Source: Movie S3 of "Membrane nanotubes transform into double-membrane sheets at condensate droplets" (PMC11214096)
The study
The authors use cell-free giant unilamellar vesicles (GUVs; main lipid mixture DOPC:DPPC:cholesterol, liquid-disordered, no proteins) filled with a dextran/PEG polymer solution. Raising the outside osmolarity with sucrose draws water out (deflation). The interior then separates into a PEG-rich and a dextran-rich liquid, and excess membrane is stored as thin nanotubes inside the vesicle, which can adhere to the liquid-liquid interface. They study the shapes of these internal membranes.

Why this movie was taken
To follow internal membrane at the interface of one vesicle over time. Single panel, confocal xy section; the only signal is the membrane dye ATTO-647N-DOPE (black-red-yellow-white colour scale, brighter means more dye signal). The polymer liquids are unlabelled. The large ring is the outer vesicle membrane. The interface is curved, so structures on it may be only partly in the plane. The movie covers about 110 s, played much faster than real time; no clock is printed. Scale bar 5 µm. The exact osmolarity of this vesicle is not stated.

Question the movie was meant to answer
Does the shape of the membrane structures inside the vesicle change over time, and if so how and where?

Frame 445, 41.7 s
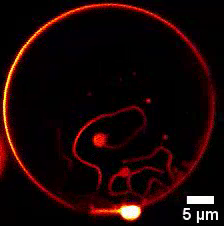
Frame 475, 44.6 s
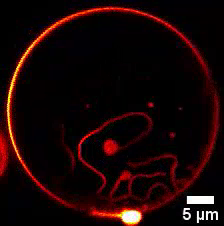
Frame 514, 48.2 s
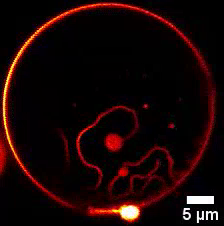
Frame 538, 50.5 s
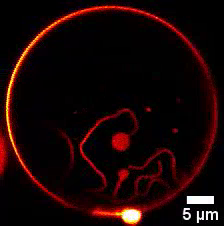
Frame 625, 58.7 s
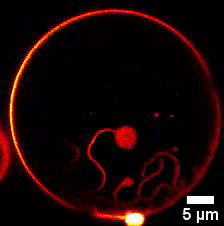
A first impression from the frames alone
Membrane uptake is nearly constant and independent of disc size. Seen (measurements in the notes): disc area, counted as two bilayers, rises at about 1 µm² per second from 2.5 to over 4.5 µm diameter. Tube is consumed at about 1.3 µm/s between 43 and 60 s. Extrapolating the line backward reaches zero close to the visible onset, so no long slow nucleus stage is evident. A rim-limited process would speed up with perimeter, and one driven by falling rim cost would accelerate. Inference: the rate is set at the tube-disc neck, or by a constant adhesion gain per tube length balanced by drag.

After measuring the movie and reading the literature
Disc growth only roughly steady, speeding up slightly
In an artificial cell, a thin membrane tube is absorbed into a flat disc at a roughly steady rate for about 20 seconds, but the disc's area growth speeds up as it gets bigger, as the authors' own plot also shows.

Membrane nanotubes lying on the liquid-liquid interface can flatten into a double-membrane disc. The first reader proposed that the disc takes up membrane at a constant rate whatever its size. The tests that matter came out mostly against this.

The average is right. Area rises at about 1.1 µm²/s for two bilayers from 35 to 71 s, and the visible tube shortens at 1.34 µm/s from 43 to 64 s. The later flattening of the area curve is tilt and focus, since the long axis keeps growing.

Independence of size is not. An accelerating power law fits better than a line, with rate scaling as radius to the 0.26-0.62 depending on edge threshold. The authors already plotted this event: SI Fig. S6a shows disc diameter against time with an inset matching this movie. Digitised, its area rate about doubles as the disc grows, and a second vesicle (S6b) slightly favours a perimeter law. Only S2, of three events, is as well described by a line. The inferred onset shifts by ten seconds or more with the law chosen, so it does not rule out a slow nucleus.

S6a also puts the supplied clock in doubt: matching the curves gives ~0.139 s per frame, so true rates may be ~0.9 µm/s and ~0.8 µm²/s.

Could the tube speed still be constant? In S3 it varies by under 20% in the 43-64 s window and scales as radius to the 0.25. But that is 1 of 2 events. In S2 the speed falls with time, 4.2 to 2.6 µm/s with fluctuations. Late in S3, after refocus, the tube is still 20 µm long, so 30-40 µm had been hidden out of plane; it then slows from 1.69 to 0.92 µm/s. Drag proportional to tube length is disfavoured, because the tube does not speed up as it runs out, but the early test is weaker than the visible length implies.

The best account is a gently rising drive as the rim cost loses weight, in line with the authors' energy curve (Fig. 5C). That is inference: no viscosity, tension or 3D data exist here, and S2's slowing tube argues against it. Area gained per tube length drifts and exceeds what tabulated diameters give, so membrane accounting is also open.

The growth curve is in the source paper; a tube-speed analysis was not found there or in searches. What remains is a modest kinetic detail of one event.

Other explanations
1. Reader's model: rate fixed at the tube-disc neck, or constant gain per tube length against drag, independent of size. Probability ~0.2. For: S3 tube speed 1.16-1.39 µm/s while D rises 1.6-fold; S2 area linear. Against: S3 and S6a accelerate; S6b rate 0.91, 0.96, 1.39 µm²/s with size; S2 tube and late S3 tube speeds are not constant.
2. Perimeter-limited uptake. Probability ~0.15. For: S6b m = 1.05, and fits at 50-65% threshold comparable to a line. Against: in the S3 window, speed proportional to R fits worse than constant (SS 8.5 against 2.5); S2 (25.7 against 7.5).
3. Apparent acceleration is purely optical: blur of small discs, changing focus (plateau 147-360), tilt. Probability ~0.15. For: m depends on threshold. Against: S6a shows the same trend, although it is the same event and likely the same images.
4. Drag along the tube proportional to remaining length (speed ~1/L). Disfavoured: SS 94 to 9.4 against 1.7-1.8 best, for assumed hidden length 0-30 µm, and the late tube slows rather than speeds up from 20 to 3 µm. The test is weaker than the visible length suggests.
Open in all: 2dA/dL drifts 0.65-0.93 µm and brightness gives 1.10 µm, against 0.23-0.34 µm from SI Table S3 diameters. Thick tube, hidden tube, or membrane from elsewhere cannot be separated here.

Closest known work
Nearest: PMC11214096 (source, opened): the same event's diameter against time is already plotted (S6a). Left as new: tube shortening speed against disc size and length, and the growth exponents; no rate law was found there.
PMC6465328 (dextran/PEG vesicle review, opened by keyword): nanotube patterns and necklace-cylinder change; no tube-to-sheet kinetics in the passages read.
PMC3211838 (tube-vesicle junction mechanics, opened by keyword): radius against length for a pipette-held tube; no consumption rate in the passages read.
PMC12550850 and PMC11926106 (abstracts only): deflated disc-like adhered vesicles; condensate wetting. No uptake kinetics in the abstracts.
Eight searches gave no tube-to-sheet uptake speed; coverage is open PubMed Central titles and abstracts.

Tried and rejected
Corrected from my first report: I had treated the visible tube as the whole tube (4.5-fold shortening) and cited S2 as a repeat of constant tube speed; a check shows a large hidden length and a varying S2 speed. I also cited a 1/L test whose value had not been printed; it is now run.
First tube tracing took shortcuts and was replaced; points before 43 s remain unreliable. Areas after ~71 s rejected for tilt/focus and after ~102 s for merging with other structures. The second, small-disc control jumped between objects and is not used. S6 values are digitised by hand from the image.
Not run: 3D measurement, viscosity or tension variation (no such data). The other movies (S1, S5-S8) were not opened.

